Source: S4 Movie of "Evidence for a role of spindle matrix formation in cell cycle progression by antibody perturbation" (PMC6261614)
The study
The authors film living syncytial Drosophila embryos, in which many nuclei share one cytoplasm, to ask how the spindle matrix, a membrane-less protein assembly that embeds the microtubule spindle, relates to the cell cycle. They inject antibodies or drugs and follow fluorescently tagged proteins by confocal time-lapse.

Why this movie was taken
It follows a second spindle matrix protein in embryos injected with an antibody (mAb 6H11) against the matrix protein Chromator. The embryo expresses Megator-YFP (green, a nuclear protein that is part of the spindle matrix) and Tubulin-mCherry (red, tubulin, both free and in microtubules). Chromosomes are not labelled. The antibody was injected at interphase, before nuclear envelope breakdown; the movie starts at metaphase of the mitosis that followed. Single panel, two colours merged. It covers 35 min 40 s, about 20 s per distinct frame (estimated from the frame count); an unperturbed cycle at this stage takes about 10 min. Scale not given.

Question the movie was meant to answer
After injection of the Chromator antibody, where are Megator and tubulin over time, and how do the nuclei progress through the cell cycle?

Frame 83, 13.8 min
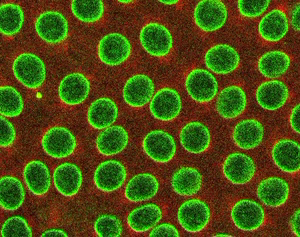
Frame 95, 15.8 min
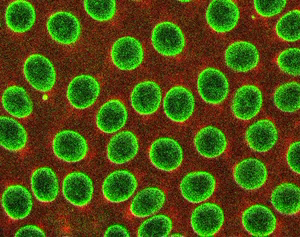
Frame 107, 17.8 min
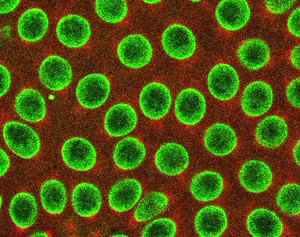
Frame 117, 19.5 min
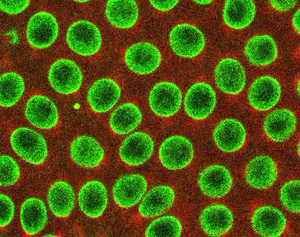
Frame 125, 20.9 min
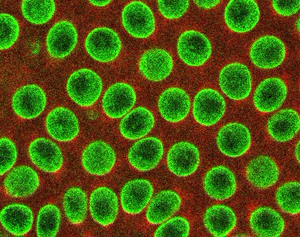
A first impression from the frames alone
Nuclei complete one mitosis, rebuild import-competent envelopes, then fail to open them again for the rest of the movie. Seen: after anaphase at 2 to 3 min, Megator refills round nuclei by about 6 to 9 min. The nuclei in view then keep Megator rims and exclude tubulin to 35.7 min without a spindle, apart from the edge nuclei. From the background, a cycle takes about 10 min. The control-antibody embryo described in earlier notes divided again at about 14 min after anaphase. Inference: the antibody spares ongoing mitotic exit but blocks the next entry, perhaps because it reached Chromator while envelopes were open and was then retained in nuclei. This is the central outcome and is not explained by a general loss of import.

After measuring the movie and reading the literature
Chromator antibody blocks the second mitosis, as published
After the antibody injection, the fly-embryo nuclei in this movie finish one division, rebuild their envelopes and, while in view, stay closed and grow without a spindle, which is the paper's own main result; about four nuclei at one corner do let tubulin in.

Not testable here: where the antibody is, Cdk1 activity, or rescue. The cause of the block is therefore inferred.

A nucleus in the early fly embryo normally opens its envelope, builds a spindle, divides and closes about every ten minutes. In this embryo the first division runs to completion. Tubulin, enriched about twofold at metaphase, is excluded from daughter nuclei to a nucleus/cytoplasm ratio of 0.42 by 9 min and stays at 0.31-0.44 to 35.3 min, apart from one out-of-focus moment. Of 2659 nucleus-observations after 8 min, 1 has spindle-like tubulin, a fragment cut by the frame edge. Megator rims persist, nuclear area more than doubles, and a dark chromosome-like void appears. Only 3 linked tracks reach the last frame and 6 pass 30 min, so the claim holds for nuclei while in view.

The control embryo opens its nuclei again at about 10.8 and 30 min, and the same kind of measurement detects both. In S1, chromosomes condense and remain condensed. In the low-dose embryo S2, the centre stays closed while the flanks build spindles at about 15 min, which argues against light damage and a natural cycle-14 pause. The arrest appears in 3 of 3 other 6H11 movies opened and in 0 of 1 control. Against a perfectly closed state, tubulin exclusion weakens late in the S2 centre.

All of this is in the source paper. Fig 4B is this movie, Fig 2A draws the same access model, Fig 1C is the local-dose experiment, and the text reports 15 experiments with no progression, up to 45 min. Arrests after cyclin knockdown or cycloheximide are known but interphase-like. That matrix failure, instead of another effect of bound antibody, stops the cycle is not established.

Two points are not discussed in the text I read. The figure clock runs about 1.26 times the movie legend's. And 'no envelope breakdown' may fail at the margin: about four upper-left S4 nuclei fill with tubulin to near-cytoplasmic level at 23.6-26.9 min, swell and form no spindle. Similar nuclei flank the zone in S2 and S11, where large single nuclei later exclude tubulin again by eye. This remains a lead: no nucleus was reliably tracked through it.

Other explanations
1. Natural long pause of cycle 14. For: cycle number of S4 is not given. Against: no cellularisation furrows noticed; nuclei sparse; S4 corner nuclei open; S2 flanks enter mitosis. About 4%.

2. Phototoxicity, anoxia or injection damage. For: S4 nuclei are lost from view late. Against: S3 divides again (1 of 1); the S2 flanks enter mitosis in the same embryo. About 4%.

3. S-phase or replication-checkpoint arrest. For: chromosomes unlabelled in S4; replication not measured anywhere (the paper infers it from size). Against: H2Av condensed in S1; dark voids in S4. About 5%.

4. Slowing only. For: marginal nuclei open. Against: no central nucleus seen opening for about 29 min after reformation, versus about 7 and 12-13 min in S3. About 5% for the centre; plausible at the margin.

5. Import or envelope defect. For: weaker tubulin exclusion late in S2. Against: Megator imported, tubulin excluded in S4. About 3%.

6. Antibody cargo disturbing Polo or Cyclin B without any matrix. Not separable with these data; it competes with the matrix mechanism, not with the arrest.

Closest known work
Nearest: PMC6261614 (source, opened): same movie, result and access model; nothing is left as new in the main finding. Only the marginal opening without division is undescribed there.

PMC7608951 (opened at passages): cyclin A/B/B3 dsRNA blocks syncytial cycles in interphase; injection at one pole gives zones arrested in cycles 12-14. Same: arrest and regional dose. Differs: agent, and interphase arrest instead of condensed chromosomes.

PMC4331435 (opened at passages): cycloheximide in mitosis of cycle 10 arrests cycle 11 interphase-like in 9/9 embryos. Same: one mitosis finishes, next entry fails. Differs: DNA mostly uncondensed.

PMC4114980 (abstract in search only): Chromator binds free tubulin.

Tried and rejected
Otsu segmentation merged crowded nuclei at 25-27 min; repeated with a local threshold. S3 counts after 20 min collapse because touching nuclei merge, and its interphase ratio there drifts up to 0.5-0.7, so only the rise above 1.5 was used. The 0.70 at 33.3 min in S4 was set aside as defocus. S2 margin tracking jumped between its first two samples (1.11 to 0.62; 1.24 to 0.63) and was not used. That neighbouring divisions compress and then spread the S4 nuclei was not tested; one search found no direct match.

